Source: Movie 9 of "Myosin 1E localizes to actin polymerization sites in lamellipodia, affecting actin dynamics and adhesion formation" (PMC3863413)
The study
The authors express fluorescent full-length or truncated Myosin 1E, a long-tailed membrane-binding motor, in cultured cells (mainly RPTPα+/+ mouse embryonic fibroblasts) and examine lamellipodia and cell-matrix adhesions.

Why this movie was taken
It belongs to a set comparing whole-cell shape under different constructs. If Movie 9, cells express EGFP-paxillin (an adhesion protein), used as the control; if Movie 10, the EGFP-tagged Myosin 1E tail (TH1+2+3, no motor head). Green is the EGFP fusion, also used to outline the cell. Four panels in a 2 × 2 layout; the legend does not explain them, but they appear to show different cells with the same construct. Filming starts about 30 min after attachment to a fibronectin-coated surface (10 µg/ml), 20× objective, one frame every 2 min for 1 h (printed clock 0 to 60 min). Scale bar 10 µm.

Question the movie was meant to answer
How do the outline, size and orientation of cells expressing this construct behave over one hour?

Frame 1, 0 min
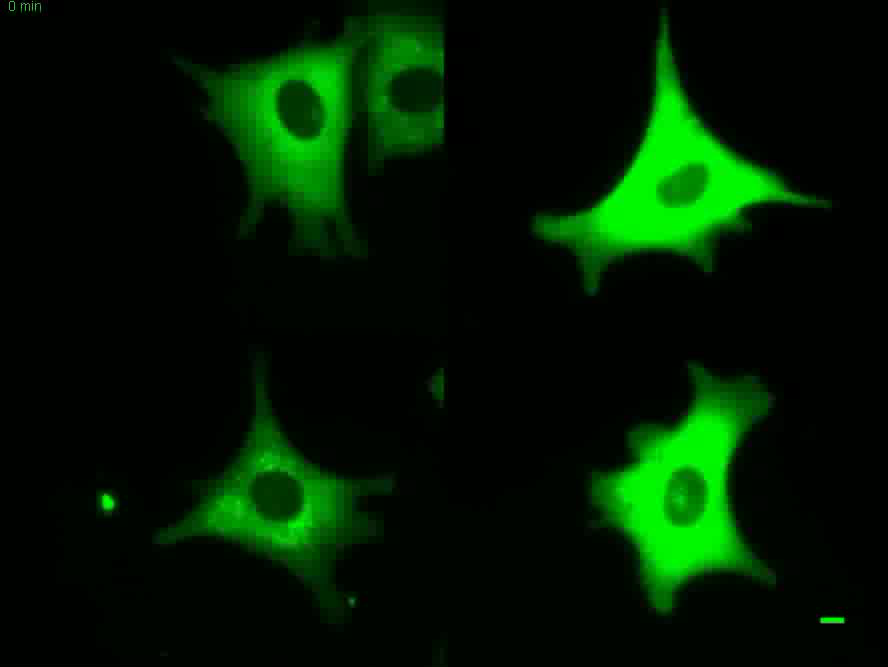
These are mouse embryonic fibroblasts, probably, that have gripped fibronectin through integrins. In such cells, branched actin assembly pushes out thin lamellipodia, new integrin adhesions recruit paxillin and anchor them, and myosin II contractility pulls the edge between anchors inward. Shape reflects the balance of these forces. Myosin 1E links membrane to actin, so the study asks whether its constructs shift that balance. This movie follows outline, size and orientation over an hour. Its place in the paper's numbered set makes these the EGFP-paxillin controls rather than cells with the headless Myosin 1E tail, although nothing in the frame itself proves it.

About 30 minutes after attachment, the cells are already well spread, roughly 100 µm across including their processes, and none is still round. They have several arms rather than one clear front: smooth concave edges span neighbouring tips, as expected of a contractile cortex held at discrete adhesions. Some arms taper to narrow points, whereas others end in broader, dim, thin lobes that may be lamellipodia. The fusion protein fills the cytoplasm and is lower in the nucleus, and one cell has perinuclear puncta, possibly vesicles. Individual adhesions are not resolved, and saturation in the brightest cells could hide them. Which arms are advancing or retracting cannot yet be told.

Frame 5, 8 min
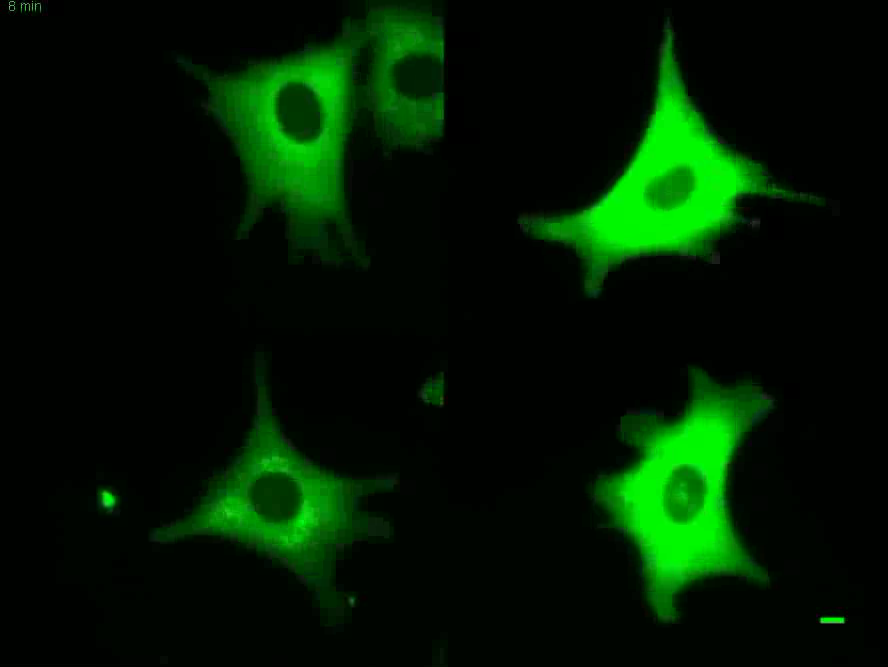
The cells are adjusting individual arms rather than changing their whole outline, so protrusion and retraction run side by side within one cell. The upper-right cell shows this best: its left arm lengthens by about 5 µm and its nucleus shifts about as far in the same direction, while the opposite arm is drained to a thin strand whose tip stays put and the short arms beneath it draw in. That fits contraction pulling the body off a still-anchored trailing process, an early hint of polarity, though a tail is not yet established.

In the lower-right cell, a side lobe pushes outward by a few micrometres and becomes thinner, probably a lamellipodium driven by branched actin. The two left-hand cells largely keep their shape, so their anchors appear to hold, although the partly visible neighbour withdraws its lower edge as its nucleus moves the same way. Perinuclear puncta persist; adhesion turnover itself remains unseen.

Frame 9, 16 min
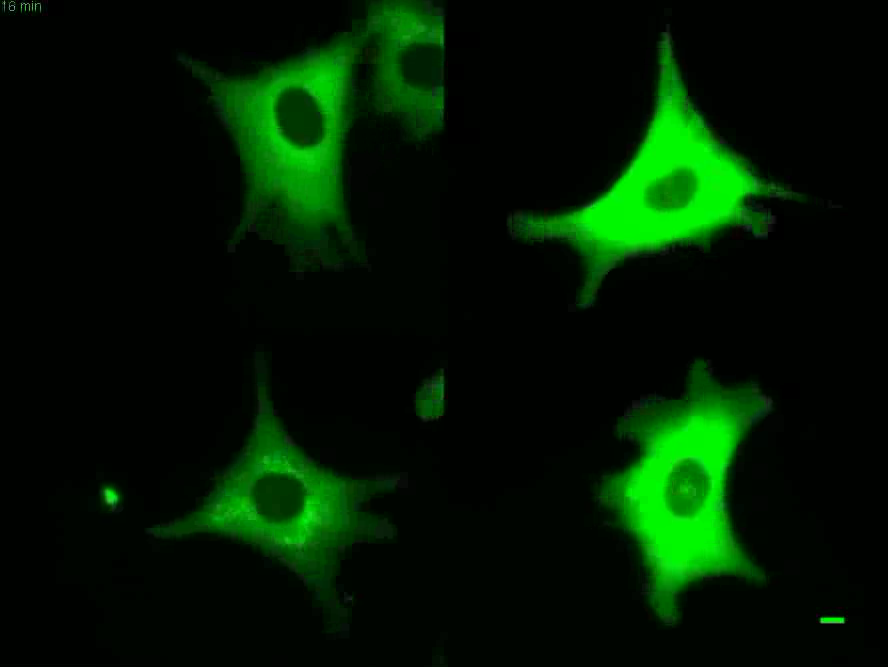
Protrusion is now spreading along the edge between existing arms as well as at their tips, in two cells at once. In the upper-left cell, the thin lower lobe fills in beside its outer prong and the nucleus drifts about 4 µm toward it, a first hint of polarity. In the lower-right cell, the lamellipodium-like side lobe barely moves further outward but widens along the flank, filling the notch toward the upper arms. Probably branched actin is assembling along these edges and new adhesions are holding them. The lower tips of the lower-right cell stay put and its nucleus drifts only about 2 µm toward the protruding end, so the body has hardly followed.

In the upper-right cell, the left arm gains roughly another 5 µm. The arm below it extends mostly by 12 min, then stops as it thins, while the long top arm shortens by about 6 µm. A small lobe grows beside the thin strand, whose outer part fades to the limit of detection, so whether its anchor still holds is uncertain. The nucleus hardly moves, which weakens my earlier hint of polarity: this cell still protrudes on opposing sides.

The lower-left cell stays nearly fixed, its adhesions presumably balancing contraction. The partly visible neighbour keeps withdrawing its lower edge as its nucleus moves away from it.

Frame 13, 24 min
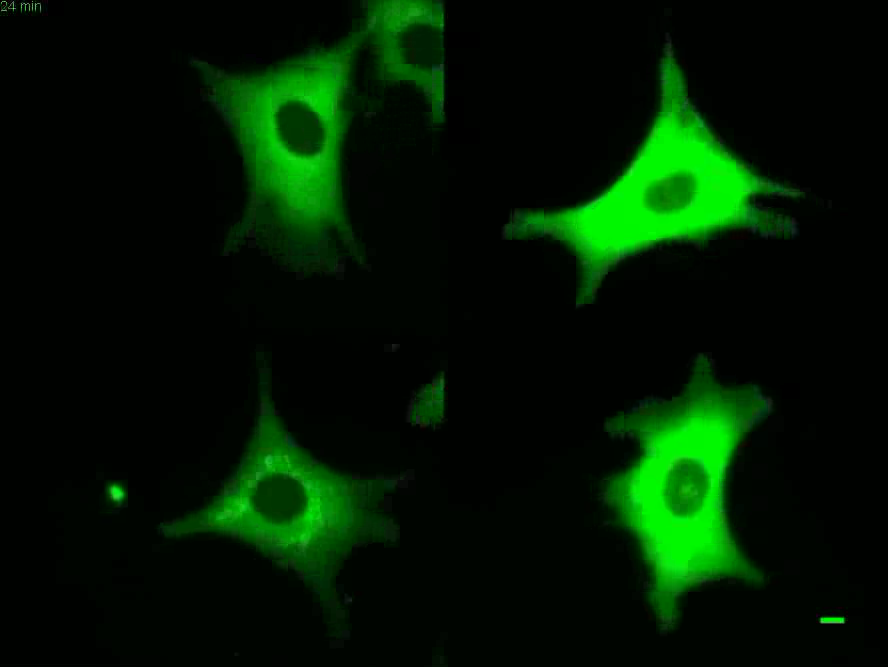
The upper-left cell goes on polarising toward its broad, thin lower lobe. Its nucleus moves another 4 to 5 µm that way while the detectable tip of the tapered arm at the opposite corner draws in by about 5 µm. The lobe gains little length but keeps filling in between its two flanking prongs, probably by branched actin assembly, while contraction draws in the rear.

The upper-right cell instead trades one anchor for another on the same side. Its thin strand now ends as a stub, some 10 to 15 µm short of where its tip lay at 8 min, as the lobe beside it advances about 10 µm. The outer strand had already faded by 16 min, so its anchor has probably released, but the moment cannot be fixed and a very dim tip could escape detection. The nucleus stays put.

The partly visible neighbour retracts fastest: its lower edge opens into a concave arch, leaving a side limb, as its nucleus moves about 9 µm away. That suggests contraction between remaining attachments.

The lower-right cell's side lobe reaches about 4 µm further, and the lower-left cell's left arm shortens similarly, without nuclear movement in either.

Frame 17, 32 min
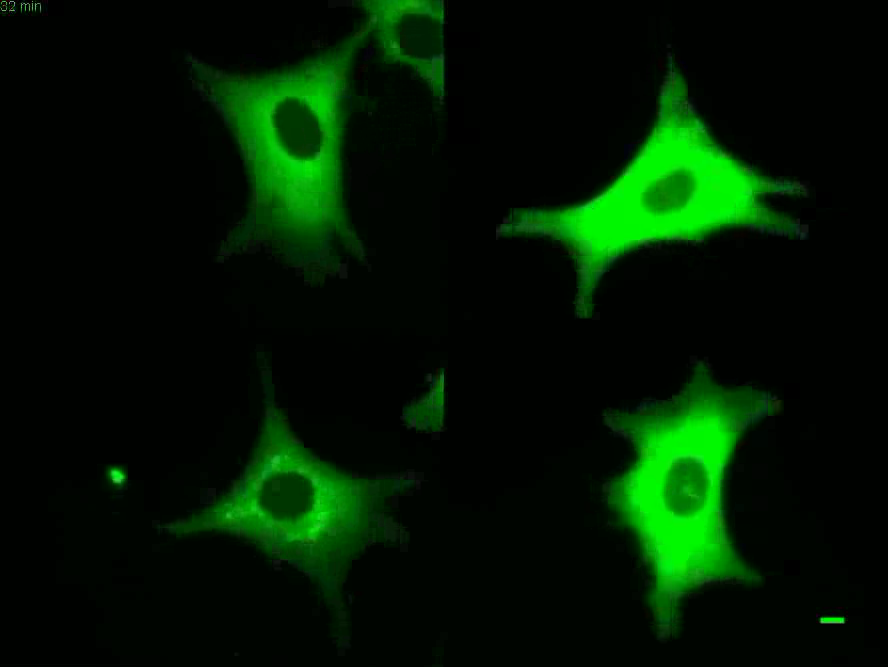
The lower-left cell has begun to shift its body, which was stationary until now. Its nucleus moves steadily, about 3 µm, toward the side where two prongs lengthen by roughly 4 to 6 µm, and the perinuclear puncta travel with it. The opposite arm thins but keeps its tip in place. Probably new adhesions under the prongs bear tension while the rear anchor still holds, so the body is drawn between them.

The upper-left cell's lobe advances only about 4 µm, while its nucleus stops and its rear arm no longer shortens. This weakens the polarity I inferred at 24 minutes.

The upper-right cell loses roughly another 8 µm from its top arm while its other arms gain a few micrometres. Its previously withdrawing strand now holds and thickens, suggesting renewed attachment. Its nucleus stays put, as does that of the lower-right cell, whose side lobe has stalled while an upper corner extends about 5 µm.

The partly visible neighbour continues to withdraw, its side limb shrinking as its nucleus moves farther away.

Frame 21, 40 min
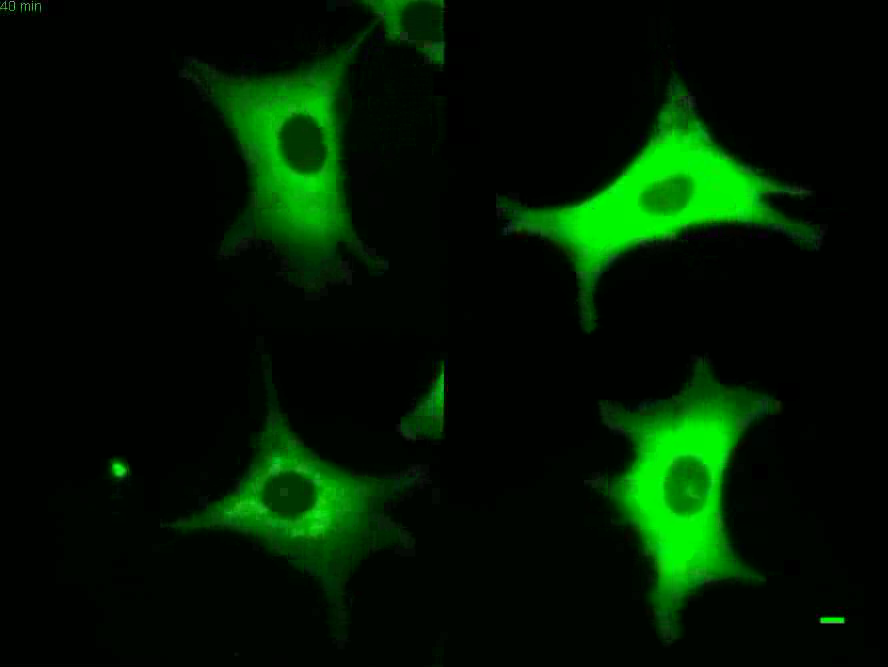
The upper-left cell has resumed its shift toward the broad lobe, so the stop I noted at 32 minutes was a pause rather than lost polarity. Its nucleus moves steadily by about 6 µm and turns closer to the cell's long axis, while one prong beside the lobe extends roughly 9 µm. The rear arms keep their tips, so the nucleus is advancing inside a still-anchored outline, probably drawn by actomyosin or microtubule forces. This is not yet migration of the whole cell.

The upper-right cell shortens its top arm by another 6 µm or so, while two lower arms lengthen by about 6 µm each and the edge between them bows inward. Its left arm splays into two points without lengthening. Contraction between spreading anchors would explain this, with the nucleus nearly fixed.

The lower-left cell's prongs still extend slightly, but its nucleus has stopped. The lower-right cell gains only a narrow spike from the flank below its side lobe, whereas the retreating neighbour has lost its side limb.

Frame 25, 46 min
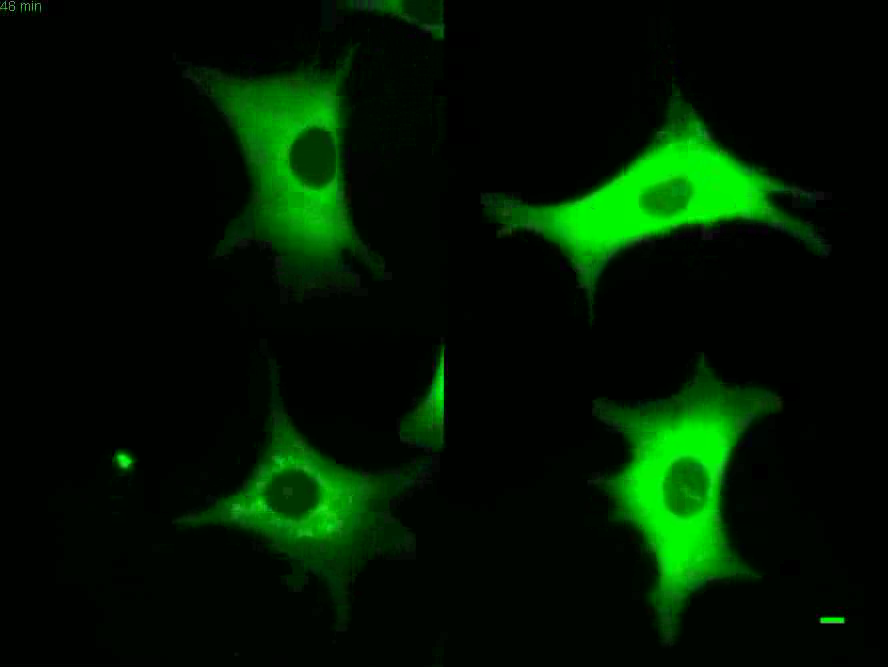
The upper-left cell has now released one of its two rear arms, adding a step of rear detachment to a shift so far confined to the nucleus. The arm reaching toward the partly visible neighbour holds until about 42 min, then lets go and recoils by roughly 15 µm, as expected if contraction had kept it under tension. The neighbour's edge is also withdrawing, so a cell-cell contact may have broken, rather than a fibronectin adhesion. The nucleus moves another 7 µm or so, rounds up and comes to lie against one flank, while the lower lobe widens. The other rear arm still holds, so whole-cell migration is not established.

The upper-right cell extends its left arm about 6 µm as the arm beneath drains to a thread and its top arm shortens further. Its nucleus stays put.

The lower-left cell draws in its left and lower tips by about 4 to 5 µm while its prongs broaden, consistent with gradual repositioning. A small lobe also buds from its lower edge between those two arms, so it still protrudes away from the prongs. The lower-right cell barely changes.

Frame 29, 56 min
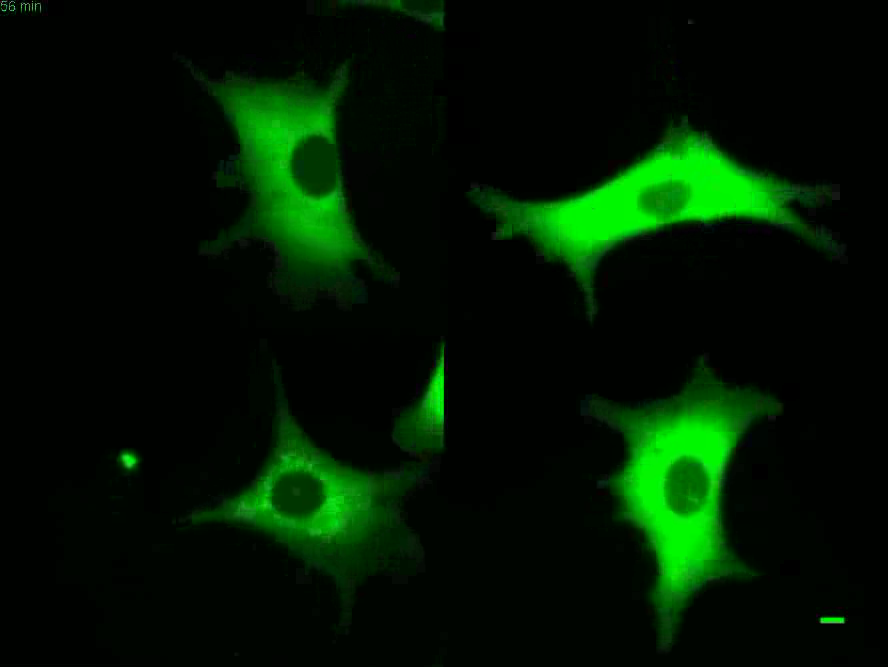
The upper-right cell is becoming elongated along one axis, and by redistributing its anchors rather than moving its body. Its top arm shortens steadily by about 10 µm while the left and right arms each reach roughly 6 µm further; the nucleus stays put. The steady retraction suggests anchors giving way progressively under contraction, unlike the sudden recoil seen in the upper-left cell. The lower strand keeps its tip, and a small protrusion fills the corner beside it.

The upper-left cell still favours its lower lobe, where the nucleus moves about 4 µm closer and a prong extends by about 7 µm. The remaining rear arm drains to a thread without losing its tip, so it is still anchored. A new protrusion appears on the flank by 54 min, so protrusion is not confined to the front.

The lower-left cell draws in its left arm by several micrometres and fills the notch beside its lower prong, as its nucleus shifts about 2 µm that way, while the lobe on its lower edge disappears. Its upper prong meets the outline of an advancing neighbour by about 54 min; whether a junction forms cannot be seen. The lower-right cell only lengthens its side lobe by a few micrometres and its lower tip slightly.

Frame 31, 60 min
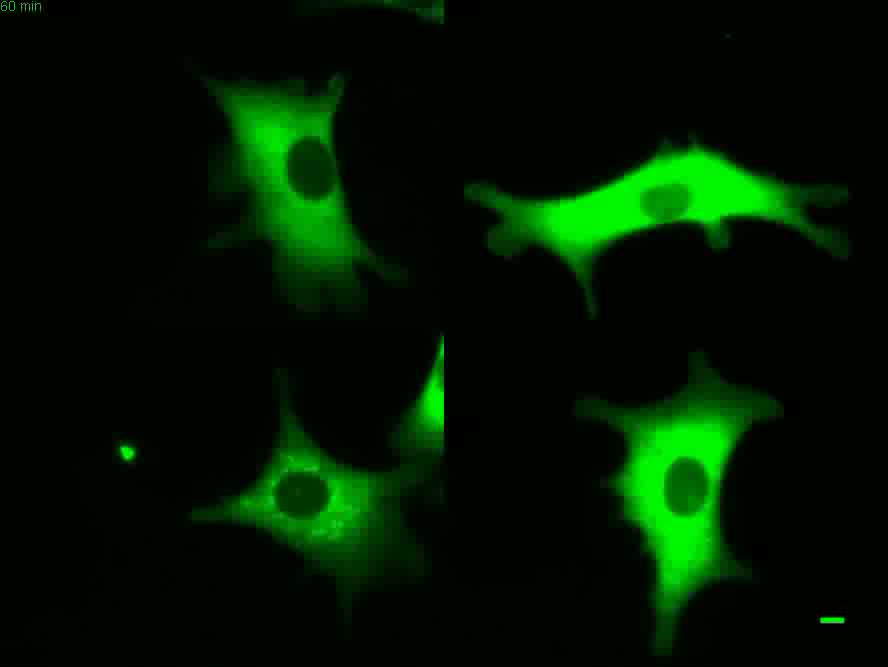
The upper-right cell has nearly lost its top arm, completing its shift to an elongated form held mainly at its two ends. The arm recoils by about 10 µm, mostly after 58 min, leaving short spikes that are perhaps retraction fibres, so its last anchors probably gave way together. Yet contraction does not silence the long flank: a lobe emerges from the concave lower edge by 58 min and reaches about 10 µm. Local branched actin could drive it, although its rounded outline also allows a bleb. The left end splits into two lobes while the nucleus stays put.

The lower-left cell's left tip withdraws by perhaps 3 µm as its nucleus edges toward the prongs, extending its slow repositioning, and its upper prong still abuts the neighbour. Its top arm also looks shorter, but the coarser final image could hide the dim tip. The upper-left and lower-right cells change little.

Over the hour, cells have remodelled anchors and outlines far more than they have migrated. These are most likely the paxillin controls, so this gives the baseline behaviour; the effect of a Myosin 1E construct has to come from the companion movies.

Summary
Fibroblast shape here reflects protrusion, adhesion to fibronectin and contraction. From other work, actin assembly extends the edge, integrin adhesions hold it, and myosin II draws the unheld edge inward. In square fibroblasts, adhesions and new protrusions concentrate at corners, and this needs paxillin [PMC3237434]. The movie shows only outline, nucleus and the EGFP fusion, so those molecular roles are inferred.

At 0 min the cells are already spread, with several arms and concave edges between them. The upper-right cell changes most: its top arm shortens through the hour and has almost gone by 60 min, while its left arm extends, leaving it elongated. The upper-left cell's nucleus moves about 26 µm toward the broad lower lobe, which begins filling in by 16 min. One rear arm recoils after about 42 min; the other thins but stays anchored. The lower-left cell's nucleus shifts about 10 µm toward its prongs, mostly after 24 min, as its left arm later withdraws. The lower-right cell extends its side lobe and lower tip by roughly 20 µm each, but its nucleus hardly moves. Protrusion and retraction coexist throughout.

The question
Largely answered for these four cells. They stay spread and multi-armed while remodelling individual arms. Outlined area stays within about 10% of its starting value in each, although dim edges make it approximate. Orientation changes clearly in one: the upper-right cell goes from roughly triangular at 0 min to elongated across its former top arm at 60 min, its length-to-width ratio rising from about 1.3 to 3.4 and its long axis turning about 30°. The upper-left and lower-right cells elongate modestly (1.5 to about 2.0 and 1.9) and the lower-left slightly, with axes turning by about 15° or less. No cell collapses or rounds up. The movie's place in the numbered set makes these the EGFP-paxillin controls. In the next movie, probably the Myosin 1E tail, two of four cells shift their outlines further relative to cell size; with four cells each and unequal panels this is only suggestive.

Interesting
1. The upper-left cell's nucleus advances while most arm tips hold, including from 32 to 40 min. Nuclear positioning may precede rear release. The movement is clear; the mechanism is not. Label nuclei, actin and microtubules, then inhibit myosin II or dynein.

2. The upper-right cell puts out a rounded lobe from its concave lower edge by 58 min, as the top arm finally retracts. It could be a pressure-driven bleb or a local lamellipodium. The lobe is certain, its link to retraction speculative. Image membrane and F-actin every few seconds, with Arp2/3 or myosin II inhibition.

3. The lower-left cell's upper prong extends toward a neighbour that advances into view through the hour, and their outlines meet by about 54 min. This could reflect attraction, matrix-borne tension or coincidence; the meeting is clear, but my confidence in any cause is low, with one pair and no junction marker. Test with cells plated at controlled spacing, traction-force imaging and a junction marker.

